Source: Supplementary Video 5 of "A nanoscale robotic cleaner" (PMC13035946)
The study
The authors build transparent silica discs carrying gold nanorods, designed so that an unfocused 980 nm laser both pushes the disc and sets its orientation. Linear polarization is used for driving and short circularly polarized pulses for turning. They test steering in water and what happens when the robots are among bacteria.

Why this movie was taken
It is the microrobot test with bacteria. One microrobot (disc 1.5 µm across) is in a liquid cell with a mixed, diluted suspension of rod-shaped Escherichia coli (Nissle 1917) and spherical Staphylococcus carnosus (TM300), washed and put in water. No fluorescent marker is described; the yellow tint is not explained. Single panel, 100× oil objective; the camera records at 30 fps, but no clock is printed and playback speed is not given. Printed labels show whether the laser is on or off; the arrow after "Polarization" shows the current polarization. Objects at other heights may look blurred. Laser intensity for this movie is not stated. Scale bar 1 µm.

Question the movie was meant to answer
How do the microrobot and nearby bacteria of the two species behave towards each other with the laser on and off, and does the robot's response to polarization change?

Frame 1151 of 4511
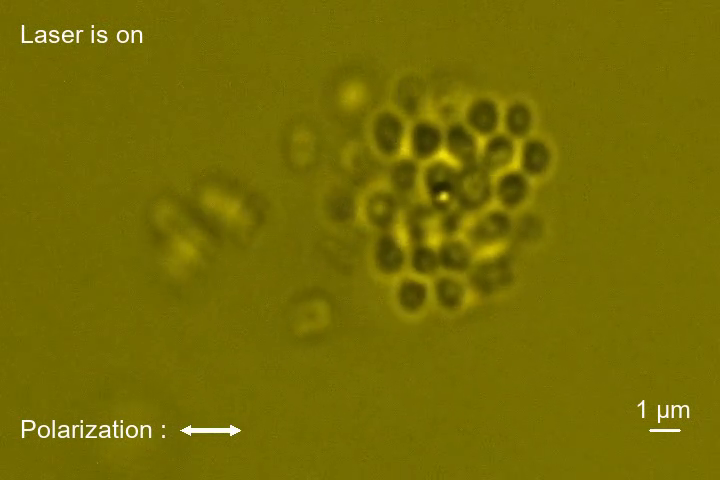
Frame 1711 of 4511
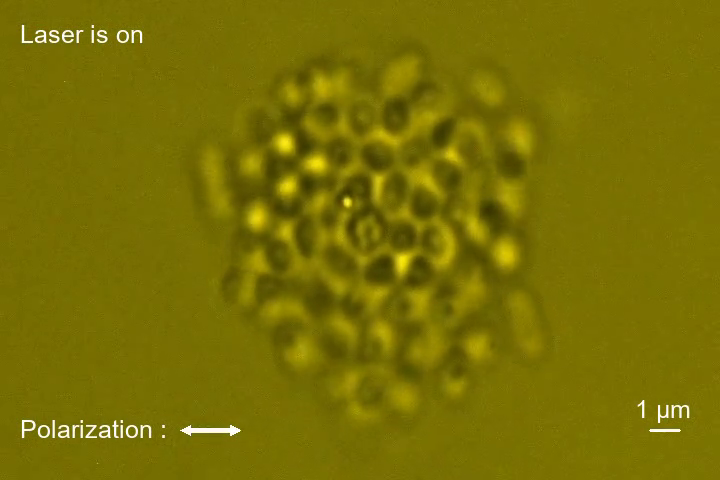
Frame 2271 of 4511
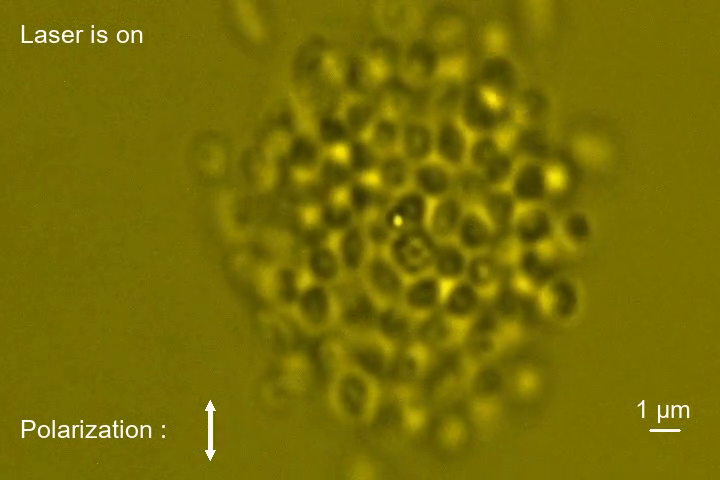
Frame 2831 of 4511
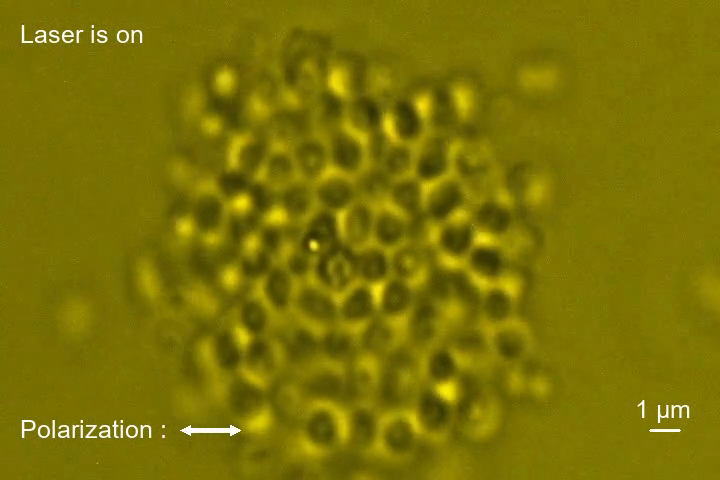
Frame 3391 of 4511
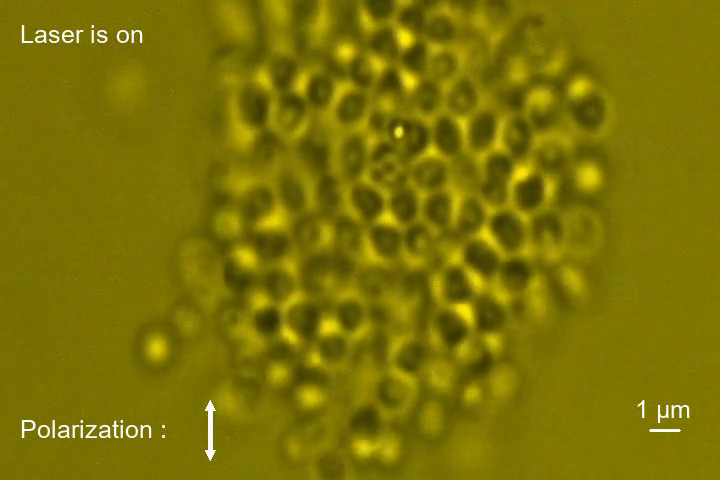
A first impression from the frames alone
The bright speck sits on the leading side of its cell throughout the spin, making it a candidate source of the torque. Seen: the speck stays about 1.1 µm from the robot's centre for the rest of the laser-on period. In the close-ups at frames 1711, 2271, 3743, 3951 and 4255 it lies roughly 15–30° ahead of its host coccus in the counterclockwise direction, which is the direction of spin. Inference: the speck is a fixed, handed asymmetry close to the heat source. If it is an absorber such as shed gold, a second hot spot could drive off-axis flow or self-thermophoresis and turn the raft without turning the robot. The speck is present at frame 799 but steady spin begins only around frame 1400–1500, so it would be at most one ingredient. The notes used the speck only as a marker and left the torque unexplained.

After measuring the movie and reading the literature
Trapped speck probably does not drive raft's spin
A bright speck rides in a fixed slot in the ring of bacteria around one robot while that raft turns steadily one way, but it looks like a loose trapped particle, and a raft in one other movie with no speck seen also turns, more slowly and in the opposite direction.

The decisive test, adding or removing a speck in the same raft, does not exist in these movies, and neither absorption nor flow was measured. What follows concerns one speck in one raft, compared with two larger rafts in other movies.

When the laser is on, the warm robot gathers bacteria into a raft packed almost like a crystal. The first reader noticed a bright speck beside the robot, leading one coccus, and proposed it as a possible source of the torque.

The geometry is largely right. The speck arrives between frames 753 and 761. After correcting a 1.18-fold vertical stretch it sits about 1.0 µm from the robot's centre in 8 of 8 time blocks, with a coccus roughly 30° behind. The raft turns counterclockwise in 95.5% of steps and 19 of 19 listed dwells between frames 1440 and 4265, 3143° in all, far more than the Brownian wobble described in the supplement.

The biological reading changes. Another cell lies about 35° ahead, so the speck occupies a gap between two bacteria. Around laser-off it jumps and changes neighbours while the cells keep their pattern (one event). It is therefore probably a separate trapped particle, and its 'lead' is what any passenger in a one-way-turning raft would show.

Three measurements speak against it as main driver. Frames 761-960, speck in place, show no counterclockwise spin (-4.0 ± 3.8° per sample). Later dwell rates range from about 2 to 19° with no relation to speck distance or contrast. And in 1 of 2 large rafts without a visible speck, Video 7, all 7 dwells after frame 1649 turn clockwise, mean -3.5° (CI -4.8 to -2.45). The other, Video 8, is marginal and changes sign.

Some measurements go the other way. Steady spin in Video 5 begins only after the speck arrives, though the raft was growing too. Video 5 is faster and steadier than the rafts without a speck. The neighbouring cell's angle differs between fast and slow samples (-16° and -37°), possibly noise. Video 7's magnification could hide a dim speck.

What turns the raft is unresolved. Handed pulses are tempting, but Video 5 keeps turning counterclockwise after a clockwise symbol and through long linear dwells. Residual light handedness or an asymmetric robot fits better and is untested.

The source passages, Fig. 4 and supplement text read mention no speck; Fig. 5 was not opened. The nearest opened outside paper, PMC8901786, shows heat-driven assembly without persistent rotation in the passages returned. The speck is a useful marker and probably not the motor, at about 80%.

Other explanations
(a) Speck absorbs light and drives a handed flow. For: fixed asymmetry near the heat source; steady spin only after arrival; Video 5 fastest; cell angle differs with rate. Against: lag, rate independent of distance and contrast, spin in 1 of 2 rafts without a visible speck. About 20% as main driver; a minor share is not excluded.
(b) Robot turning by handed circular pulses drags the raft. For: 7 of the 9 sampled circular symbols in Video 5 are counterclockwise; Video 7 is near zero before its first clockwise symbol and clockwise after. Against: a clockwise symbol at 3329 in Video 5 is followed by 9.3° counterclockwise; spin runs through long linear dwells (43 HH samples at 11.6°) with no burst at switches (HV 12.8, VH 11.2, HH 11.0, VV 7.6); Video 8 first turns counterclockwise (+2.9) after a clockwise symbol. Short pulses can fall between samples. About 15%.
(c) Residual ellipticity, handed scattering or heat pattern of the robot, off-centre thrust or beam gradient. Fits spin in both linear states and different signs between movies. None tested; together about 65%.
(d) Brownian rotation, as the supplement says: my estimate for a disc of about 5 µm radius is about 55° rms (inference) against 3143°; excluded for frames 1440-4265 of Video 5 only.
(e) Tracking or aspect artefact: aspect corrected; registration NCC typically 0.97, minimum 0.80. Injected rotations of 6 and 15° were recovered for Videos 7/8 on same-frame copies, an easy test, using an earlier mask. Very unlikely for Video 5.

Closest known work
Nearest opened, PMC13035946 (source; passages and Fig. 4): same movie; explains trapping and calls cluster rotation Brownian; no speck. What is left as new is the measured one-way turning and the particle's fixed slot, in one raft.
PMC8901786 (passages opened): laser-heated graphene oxide reversibly assembles silica beads and gathers E. coli; same kind of heat-driven assembly, no persistent rotation in the passages returned.
PMC13523793 (opened for 'rotat', no match).
Search abstracts only: PMC13381599 (thermo-osmotic rotation of single cells on a gold film; deliberate flow, fixed film), PMC12893283 (driven nanoparticle clusters turn targets via flow, set by light handedness or beam displacement), PMC8346629 (clusters with light-absorbing particles, driven by electro-hydrodynamic flow).

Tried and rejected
Robot-template tracking gave false angle jumps before about frame 1440, so raft registration was used for rotation. The first whole-window run lost correlation for large rafts; replaced. First Video 7/8 runs sometimes locked onto printed text, exposed; rates come from the remasked run. The polarization classifier of a check failed for Videos 7/8; replaced. 'Spin follows pulse handedness' was weakened by the clockwise symbol at 3329. Rotation after laser-off is not measurable beyond a few samples. Before frame 760, small rafts gave +17, -12 and -2° means with large scatter: no steady direction, and no usable baseline. Rate fell slowly with time (rho -0.35), unexplained. Not run: an injected-rotation check on Video 5, a matched-size comparison and a per-frame error on the host angle.

